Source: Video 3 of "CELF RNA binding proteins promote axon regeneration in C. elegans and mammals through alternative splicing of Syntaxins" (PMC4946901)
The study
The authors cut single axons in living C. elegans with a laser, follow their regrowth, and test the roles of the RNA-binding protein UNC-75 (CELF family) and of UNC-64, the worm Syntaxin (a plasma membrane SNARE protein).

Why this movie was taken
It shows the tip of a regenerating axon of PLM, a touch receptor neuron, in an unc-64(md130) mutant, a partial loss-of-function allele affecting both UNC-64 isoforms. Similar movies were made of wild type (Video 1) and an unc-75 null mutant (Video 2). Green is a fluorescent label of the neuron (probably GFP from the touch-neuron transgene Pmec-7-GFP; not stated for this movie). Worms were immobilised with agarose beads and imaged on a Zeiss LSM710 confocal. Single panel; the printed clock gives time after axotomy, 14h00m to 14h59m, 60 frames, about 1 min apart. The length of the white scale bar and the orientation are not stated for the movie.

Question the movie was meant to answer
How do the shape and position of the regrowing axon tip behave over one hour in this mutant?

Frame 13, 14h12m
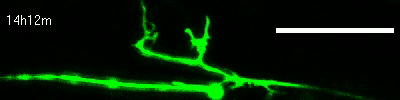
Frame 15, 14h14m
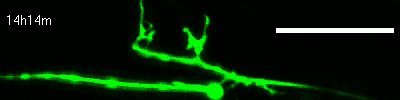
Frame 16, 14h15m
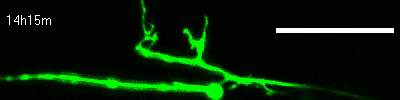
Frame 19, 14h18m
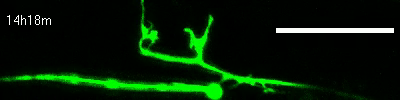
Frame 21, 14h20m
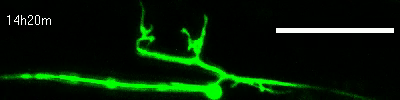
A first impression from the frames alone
Round label-excluding holes recur inside the second ending, and one persists for several minutes. Seen: a small dark hole appears inside the filled stalk at 14h10m-14h11m. Holes are present again at 14h21m-14h27m. A rounded hole keeps nearly the same place from 14h45m to 14h50m and is only faintly marked at 14h51m-14h52m. From about 14h38m the web also looks mesh-like more often than early in the hour. The notes read these as gaps between struts. Inference: at least the rounded, fully enclosed ones could instead be vacuoles, macropinosomes or clustered unfused membrane that exclude a cytosolic label. Established knowledge: Syntaxin supports fusion at the plasma membrane, so retrieved or undelivered membrane accumulating inside a stalled growth cone is a plausible consequence of reduced UNC-64. True fenestrations in a thin lamella are the main alternative.

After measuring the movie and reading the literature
Short-lived holes in a regrowing worm axon tip
A regrowing nerve ending in one Syntaxin-mutant worm shows real small dim holes, one lasting about eight minutes, but one normal worm shows a hole just as wide and at least as deep, so gaps or thin spots in an ordinary growth-cone web are more likely than trapped membrane.

A regenerating PLM axon in one unc-64(md130) worm carries, beside its main tip, a stalled forked ending: a stalk widening into a web between two arms. The first reader saw dark holes there and suggested membrane compartments trapped by weak Syntaxin function.

The test that would decide this, a membrane marker with z-stacks, is absent, so the cause is untested. What is seen is that holes are real. Compact holes occur in 17 of 60 frames; eight of these are one hole, present in every frame 46-53, within about two pixels, depth 37-120 grey levels. The same detector gives at most 6 in thick axon. Frames 21-24 are marginal, and the late increase is confounded by heavier clipping early.

The history of the long hole cuts both ways. A dim patch occupies its place from frame 41, its borders and the neighbouring prong change, and dim patches with weak or no wall remain after it fills. That fits a thin or perforated sheet with moving borders. But the patch was already enclosed at 42-43, and the hole is round, fixed and fills in place, which a vacuole would also do. Its residual brightness does not discriminate cleanly.

Wild type is the main comparison. In Video 1 a side web opens a hole as wide (4.2-4.7 px) and at least as deep (82-137) for three frames. Such holes therefore do not need reduced UNC-64. Against my reading, holes are commoner per web frame in unc-64 (17 of 55) than wild type (6 of 45) or unc-75 (3 of 60), so a longer-lived web is not enough to explain the excess. Clipping is: wild-type webs are more saturated, and in matched frames the counts are 11 of 27 and 5 of 19; unc-75 stays low at 3 of 43. Frames are not independent and each genotype is one animal, so neither an effect nor its absence is shown. A low count in unc-75, which reduces UNC-64A, does not favour a Syntaxin cause.

The nearest paper opened, PMC3337222, reports stationary lumen-bearing vacuoles in normal frog growth cones and cites lifetimes of 10-20 minutes, so a vacuole would also be ordinary. PMC10112904 reports small, poorly protrusive unc-64 growth cones. The source paper mentions only dynamic filopodia without elongation, and its relevant figures show no holes analysis.

Verdict: observation confirmed in one ending; trapped-membrane reading unsupported; hole versus vacuole open, with a gap or thin spot favoured at about 70%; low interest.

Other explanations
1. Vacuole or macropinosome excluding GFP, not specific to the mutant: about 23%. FOR: PMC3337222 describes stationary lumen-bearing vacuoles (0.5-1.25 um) in normal Xenopus growth cones and cites 10-20 min lifetimes; the long hole is round, fixed, minutes long and already enclosed at 42-43. AGAINST: borders weaken and change around it, and dim patches of irregular outline precede and follow it.
2. Unfused or retrieved membrane caused by reduced UNC-64: about 4%. FOR: highest hole frequency and longest run in the unc-64 movie. AGAINST: equally wide, at least as deep hole in wild type; clipping-matched excess over wild type is small (11/27 against 5/19, not independent frames, 1 animal each); no membrane evidence. unc-75, which lowers UNC-64A, has fewest (3/60), opposite to the prediction.
3. Noise, compression or display: about 3%. AGAINST: depth 37-120 over 8 consecutive frames against a null of at most 6 in thick axon. Clipping can hide holes but not create them.

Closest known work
PMC3337222 (opened), nearest: stationary vacuoles with a lumen in normal Xenopus growth cones, minutes long. Same: persistent lumen-like spots in a growth cone. Differs: membrane dye, culture, frog. What is left as new is only the instance: label-poor holes in regenerating C. elegans PLM endings in vivo. 
PMC10112904 (opened): a hypomorphic unc-64 mutant has small, less protrusive VD growth cones. Differs: developing neurons; a search for vacuole gave no match. 
PMC4946901 (source, opened): holes not reported in passages read. 
PMC2762468 (abstract only): C. elegans growth cone lamellipodia and filopodia; a lead only.

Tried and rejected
A plain hole count across movies mixed open loops between filopodia with compact holes, so counts were limited to compact holes in web. 
My earlier idea that the mutant simply has a web for longer was tested and failed: webs exist in 55, 45 and 60 frames but hole fractions differ. Clipping explains part of the difference with wild type, not the low unc-75 value. 
My earlier statement that the dim patch had open borders before the hole was too strong: frames 42-43 are enclosed. 
Web brightness does not predict depth (r = 0.05). The ring-contrast centre finder often locked onto the outer notch. 
Co-movement of hole and web borders was uninformative: both are nearly still in frames 46-53. Pixel size could not be calibrated.

